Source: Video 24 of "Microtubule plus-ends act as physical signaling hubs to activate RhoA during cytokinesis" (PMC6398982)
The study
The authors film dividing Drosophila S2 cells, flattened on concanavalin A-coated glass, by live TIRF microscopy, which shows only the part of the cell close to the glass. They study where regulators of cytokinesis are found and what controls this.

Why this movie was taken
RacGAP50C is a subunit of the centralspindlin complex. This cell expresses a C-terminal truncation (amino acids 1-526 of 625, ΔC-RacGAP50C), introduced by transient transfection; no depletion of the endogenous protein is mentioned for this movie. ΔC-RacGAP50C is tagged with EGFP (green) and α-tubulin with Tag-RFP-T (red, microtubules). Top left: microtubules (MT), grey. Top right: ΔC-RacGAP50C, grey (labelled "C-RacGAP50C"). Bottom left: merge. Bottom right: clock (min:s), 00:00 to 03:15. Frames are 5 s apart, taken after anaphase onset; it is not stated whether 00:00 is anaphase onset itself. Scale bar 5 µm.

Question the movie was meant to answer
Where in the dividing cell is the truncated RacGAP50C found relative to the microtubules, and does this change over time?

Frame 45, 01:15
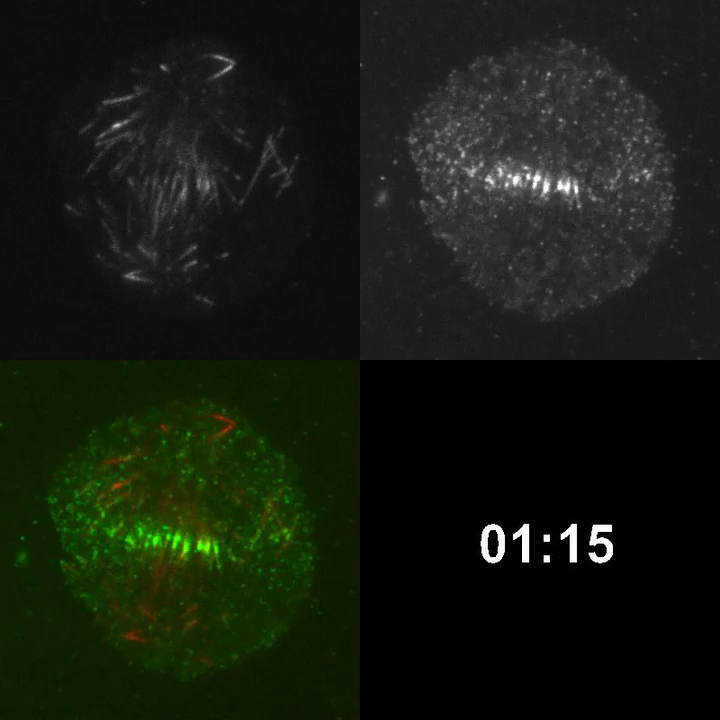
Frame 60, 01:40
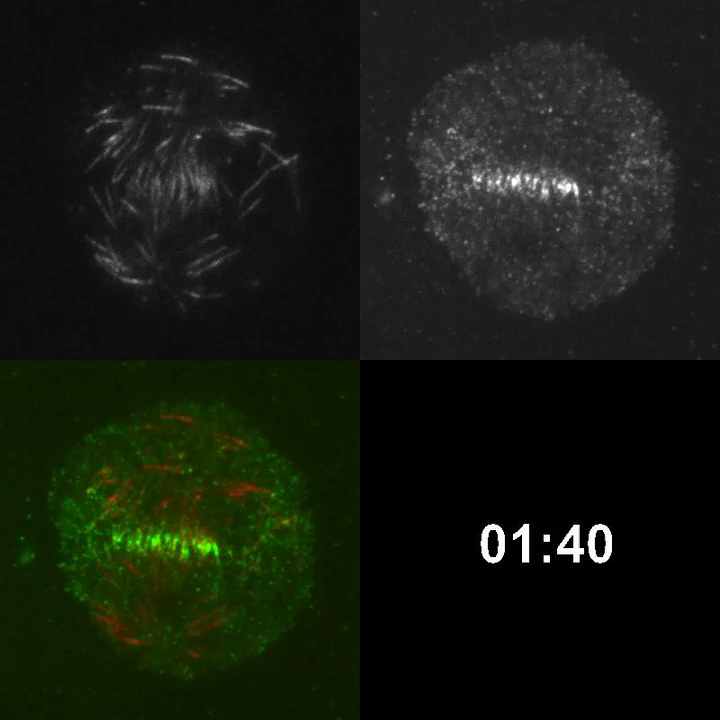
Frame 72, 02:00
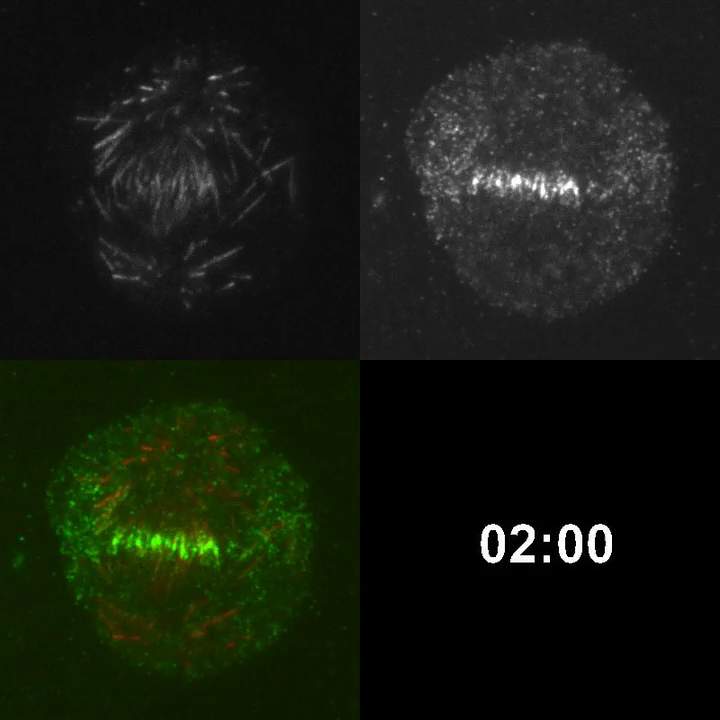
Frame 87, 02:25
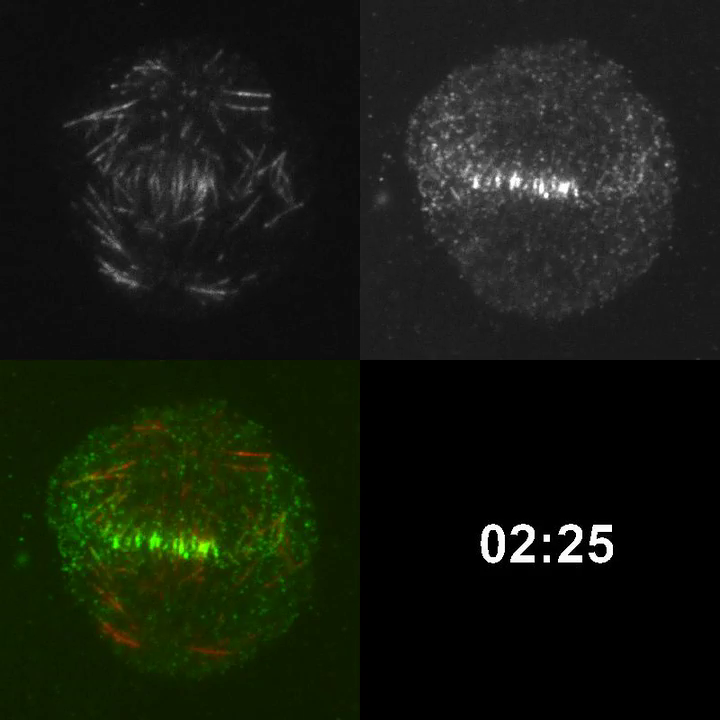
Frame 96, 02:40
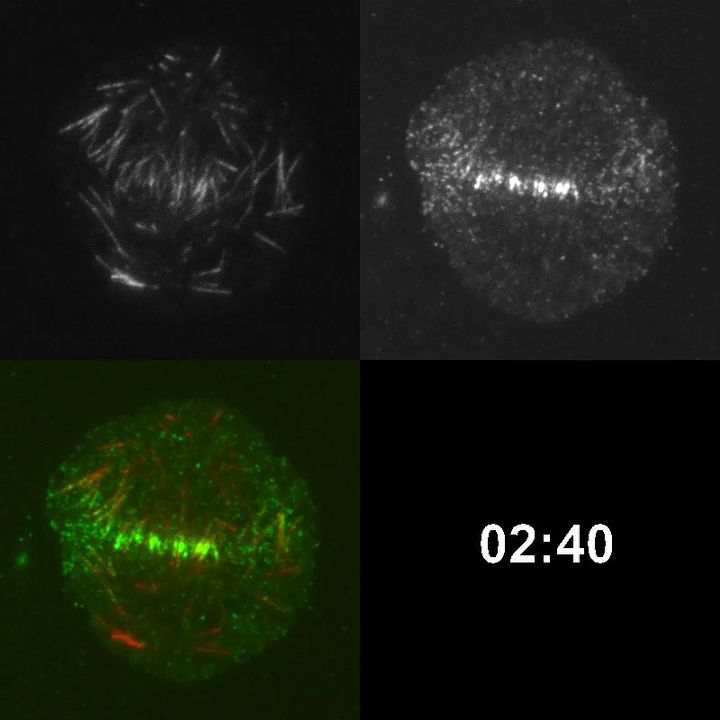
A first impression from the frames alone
Shaft binding is limited to equatorial astral microtubules, even without tip loading. Seen: flank microtubules carry ΔC-RacGAP50C as streaks (clearest 02:30 to 02:40 and 02:50 to 03:15), while polar ones of similar or greater tubulin signal carry almost none; my estimate was about 1.4 times the adjacent signal at flanks against about 1.1 at poles. Inference: the cell still distinguishes equatorial from polar microtubules when tip clusters are absent, so this spatial cue does not depend on tip accumulation. Overlap polarity, greater stability, or local phosphoregulation of centralspindlin (for example by Aurora B, known to promote its clustering) could set it. Flank microtubules also lie in a punctum-rich zone, so chance overlap must be excluded.

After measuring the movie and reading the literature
Truncated RacGAP50C marks equatorial more than polar microtubules
In the one dividing fly cell available, a shortened cytokinesis protein that no longer gathers at microtubule tips still lies along microtubules near the cell's equator about nine times more, for the same amount of tubulin, than along those around the poles, but the normal protein is probably still present and could be guiding it there.

First, what is missing. The claim that the equatorial cue does not need tip loading requires ΔC-RacGAP50C in cells depleted of the endogenous protein, more than one ΔC cell, a polarity marker, and Aurora B inhibition in ΔC cells. None can be run on these movies. The nearest controls came out against it: 0 of 2 tip-deficient conditions clearly repeat the pattern. With ΔPTIV, flank and pole do not differ (0.133 against 0.120 per tubulin; few flank microtubules). After EB1 depletion, MKLP1 gives a weak early flank signal (ratio 1.13) that is gone later.

What is seen, in 1 of 1 ΔC cell, is a real difference. Compared with lines shifted sideways, GFP along traced microtubules is raised 1.28-fold at the equatorial flanks (CI 1.25-1.33) and 1.08-fold at the poles (1.06-1.10). Per unit tubulin this is 0.47 against 0.05, and an independent mask agrees. The flank signal peaks at zero displacement, drops when images are scrambled in time, and persists at equal local background. Polar microtubules are brighter in tubulin, so bleed-through would act the other way.

The pattern is not a clean on/off rule. Polar label is weak but present. The lower flank (1.13) is much weaker than the upper (1.31). The contrast already exists in the first 35 s, though smaller (0.40 against 0.16). In the upper-left oblique zone the signal maximum lies off the microtubules, towards the puncta, so the local pool contributes. On the left fan label rises towards the equator-facing end in 74% of 34 segments, but four other microtubule sets show no such bias.

Cause is inference. The truncation keeps its MKLP1-binding region; equatorial astral microtubules become bundled by MKLP1 into 'midzone satellites'; an N-terminal Tum fragment activates the plus-end-directed motor (PMC4838857). Riding on that complex, with or without endogenous RacGAP50C, is the simplest reading. Wild-type movies show the same preference in 2 of 2 (late RacGAP50C 0.398 against 0.035; MKLP1 0.733 against 0.077), tips included; earlier, WT RacGAP50C also labels poles strongly (0.615 against 0.358).

The source paper states that midzone and equatorial cortical localization of ΔC is unaffected and shows this cell in Fig 5F; I found no shaft description or measurement in the passages read. What is left as new is a measured shaft-level instance, in one cell, of a known equatorial preference. The wider interpretation is partly supported at most.

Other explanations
1) Hitch-hiking on endogenous full-length RacGAP50C/centralspindlin, itself patterned normally (about 0.5; compatible with the explanation above). For: no depletion is mentioned for this movie; late WT RacGAP50C shows the same preference (0.398 vs 0.035 per tubulin); two tip-deficient controls do not clearly repeat the effect. Against: no visible tip clusters, so ΔC does not mirror the endogenous tip pool. Untested, and it undercuts independence from tips.

2) A local equatorial zone of GFP puncta/cortical pool feeding nearby microtubules (about 0.4 as a contributor). For: label follows that zone, including its lopsidedness (background 40 vs 27 at 15-30 px), and the upper-left shift map peaks towards it. Against pure chance overlap: zero-shift peaks at both flanks and contrast at matched background of 12-40.

3) Aurora B/phospho gradient or more stable equatorial microtubules (0.3 as the upstream cue). The paper shows ABK is needed for tip assembly and lies at the equator; untested in ΔC cells.

4) Bleed-through, TIRF depth, saturation (<0.03). Polar microtubules are brighter in tubulin; saturated GFP pixels are <0.1% after the first image.

5) Residual tip-tracking smeared along short microtubules (about 0.15). For: left-fan end bias; the paper still scores tips in a minority of ΔC cells (Fig 5H). Against: even label along right-flank microtubules.

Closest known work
Nearest: PMC6398982 (opened, source). Same: this cell, the equatorial preference of the wild-type complex (tips), equatorial astral bundles carrying MKLP1. Left as new: only that the ΔC label on microtubule shafts, measured here, is also stronger at the equator in this cell.
PMC4838857 Tum/RacGAP switch (opened, passages): the N-terminal 65 residues activate the Pav plus-end motor; discusses centralspindlin on overlapping astral microtubules in embryos. No C-terminal truncation on S2 astral microtubules in the passages read.
PMC4395295 CYK4/MKLP1 antiparallel bundling (search opening only).
Vale et al. 2009 (kinesin-6 at S2 cortex and tips): title search did not return it and the id I tried was not in the collection; known only through the source paper. PMC3302730 (midbody assembly, Hu 2012) also could not be opened. Nishimura & Yonemura 2006 known only by citation. Prior report of such shaft label in the unopened papers is therefore not excluded.

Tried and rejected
Pure chance overlap with puncta at the flanks: rejected by sideways shifts, shift maps, time scrambling and matched background; not rejected for the upper-left oblique region.
Bleed-through or brighter tubulin: rejected (polar signal per tubulin about a ninth of the flank value).
'Appears only after 01:15': rejected.
Uniform whole-shaft label throughout the equatorial zone: rejected for the left fan and lower half.
General equator-end bias along microtubules: rejected outside the left fan.
A first analysis of the other movies used GFP-thresholded masks that cut off polar regions in Video 22 and an equator line for Video 3 that did not separate flank from pole (no gradient found there: per tubulin 0.25-0.6 at most distances); both were replaced in a check with masks and an equator line set by eye.
The ΔPTIV negative has low power: 591 flank ridge points beside a strong midzone band.

